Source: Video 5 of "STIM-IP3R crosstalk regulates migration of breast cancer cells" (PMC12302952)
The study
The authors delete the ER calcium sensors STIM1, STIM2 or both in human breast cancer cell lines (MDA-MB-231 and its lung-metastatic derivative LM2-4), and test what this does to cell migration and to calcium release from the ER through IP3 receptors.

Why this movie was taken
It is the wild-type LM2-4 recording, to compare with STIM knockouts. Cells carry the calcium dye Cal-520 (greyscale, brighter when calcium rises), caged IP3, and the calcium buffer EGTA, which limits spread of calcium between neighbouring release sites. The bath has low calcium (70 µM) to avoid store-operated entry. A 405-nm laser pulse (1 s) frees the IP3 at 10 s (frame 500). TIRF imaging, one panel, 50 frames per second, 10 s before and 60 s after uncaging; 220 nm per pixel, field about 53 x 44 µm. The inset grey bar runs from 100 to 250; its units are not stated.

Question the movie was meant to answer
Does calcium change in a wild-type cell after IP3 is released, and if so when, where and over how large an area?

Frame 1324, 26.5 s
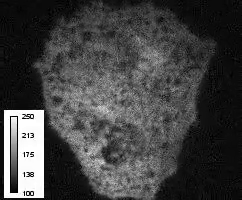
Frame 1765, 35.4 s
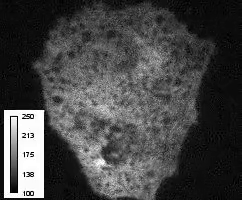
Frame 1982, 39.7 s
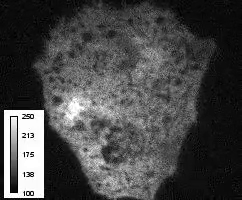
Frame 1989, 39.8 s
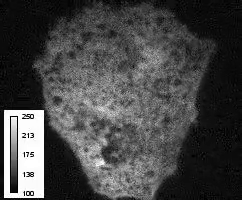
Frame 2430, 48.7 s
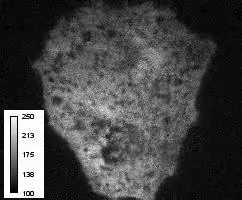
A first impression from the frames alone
One site switches from brief flashes to prolonged openings. Seen: this site is silent or near resting level until single flashes at 31.9 and 33.2 s. It then flashes in a cluster at 34.2-34.9 s and holds a flat plateau of about 0.8 s (35.2-36.0 s) that ends within about 0.1 s. The sheets add that it is bright at both 39.8 and 40.0 s, after looking ordinary at 38.0 s, so a second long or rapidly repeated event is likely. Most other sites are bright for only about 0.1 s. Inference: this cluster may enter a different gating mode, escape calcium inhibition, or sit on an ER store that refills locally. The steep end argues for collective closure rather than gradual emptying of the store.

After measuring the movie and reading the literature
Calcium release site sometimes stays on much longer
In one cell each of two wild-type breast cancer lines, a fixed calcium release site that also gives brief flashes stayed bright at a nearly steady level once for 0.7-1 s and once for over 2 s, then dropped within about 0.1 s, although hidden short gaps could not be ruled out.

The test that would settle this could not be run: only every sixth frame was available, so gaps shorter than about 0.1 s would be missed. No blocker, subtype knockout or calcium-free recording exists among the movies.

What is seen: one site between the dark area and the cell edge gives brief flashes, a short cluster, then seven consecutive bright samples (35.16-35.88 s) and a return to baseline within one sample. Position is stable and the level is flat (48.9 then 49.6). Frames are not repeated and clipping is modest. The site was already active at 14.0 and 24.1 s and brief flashes continue afterwards, so it has a temporary active epoch, not a permanent switch.

Such events are rare: 93% of 294 events in this cell last one sample, and only 2 last six or more, one of them irregular. One of five other movies, wild-type MDA-MB-231, has a clearer case: 20 of 20 samples bright for 2.3-2.5 s. None of four knockout cells shows a flat event. That is 2 of 6 cells, one plateau each, with one cell per genotype; no STIM effect follows.

The best reading is a sustained or near-continuous burst from an IP3-receptor cluster. Absence of decline argues against gradual store emptying. Several measurements weaken a clean two-level picture. Plateaus are brighter than brief flashes in both cells (p 0.002; p below 0.001). The main site has intermediate samples. The surrounding halo grew in the second cell but not clearly in the main one. Undersampling may lower brief peaks, but that is untested. Dense repeated puffs remain possible in the main cell (21% chance if samples are bright 80% of the time) and less so in the second. Membrane calcium entry is a smaller rival. Gating mode, escape from calcium inhibition and local refilling are not tested.

The source paper does not report this in the passages and figures read (Figs. 5, 6, S4). The nearest opened paper describes 'square' puffs with a plateau, about 18% of puffs in HEK cells; another finds a long duration tail with IP3R2. What is left is the length, in EGTA-loaded cells, where modelling says sustained release may not be seen; whether it exceeds known square puffs is unproven. Next: original 50 frame/s data from all cells, durations at every site, then subtype knockouts and zero external calcium.

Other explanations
1. Ordinary puffs in rapid succession, gaps missed by 0.12 s sampling: about 25%. Main cell: 7 of 7 bright samples still occurs 21% of the time if samples are bright with probability 0.8, 8% at 0.7, so not excluded. V1: 20 of 20 gives 0.12 at 0.9 and 0.012 at 0.8, so an almost gap-free burst would be needed.

2. Plasma-membrane calcium entry (for example a Piezo1-type channel): about 10%. For: flat level, abrupt ends in TIRF. Against: 70 µM bath calcium, no pre-uncaging event at these sites in only 10 s, puff-like flashes at the same spot. No blocker or calcium-free recording.

3. Organelle movement, focus or compression: about 5%. Against: fixed centroid, abrupt on and off, no whole-cell jump. For: grain correlation slightly raised; other long signals in the main movie (y133 x125; y132 x140) lie in the dark area and may be moving material; they were not counted.

4. Special mechanism named by the first reader (mode switch, escape from inhibition, refilling store): a sub-case of the best reading that the movie cannot test.

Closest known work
Nearest: PMC9971896 (opened), Smith and Taylor 2023. About 18% of IP3-evoked puffs in HEK cells with IP3R3 were 'square', with a sustained plateau; excluded from kinetics, mechanism not addressed. Same: shape, caged IP3, TIRF. Different: cell type, and lengths of 0.7-2.4 s here; their plateau lengths were not in the passages read and their supplement was not opened, so 'longer than known square puffs' is unproven. It cites Wiltgen 2014 (coupled closings), which I could not open.

PMC6127726 (opened), Mataragka and Taylor 2018: puff durations vary; IP3R2-only cells have a tail of very long events. Subtype here unknown.

PMC4288706 (opened), Rückl 2015: modelled and Xenopus sustained releases of seconds among puffs; states that sustained release may not be observed with EGTA. Here EGTA was loaded, effective amount unknown.

PMC3364945 (opened): model of release lifetimes; EGTA shortens release.

PMC7253181 (opened): sustained release is diffuse, unlike these fixed sites.

PMC5702060 (opened): fixed puff sites.

PMC6685976 (abstract only): Piezo1 flickers.

Left as new: only two long plateaus in EGTA-loaded breast cancer cells.

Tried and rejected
Full-rate trace through view_frames: returns only kept frames. First detector run gave no output; replaced. Saturation, frozen frames and drift checked; none explains the plateau, though clipping could hide steps and compression could smooth it. Equal amplitude of brief and long events: tested and not supported (p 0.002 main; p<0.001 V1), so only an overlap in the main cell is kept. Halo growth: seen in V1, not clear in the main cell. STIM dependence: not claimed. Other long detections (main y133 x125 and y132 x140; V1 y92 x195; V4 y143 x188) are irregular and not counted. The region count of 8 samples overstates the plateau; the spot trace gives 7.

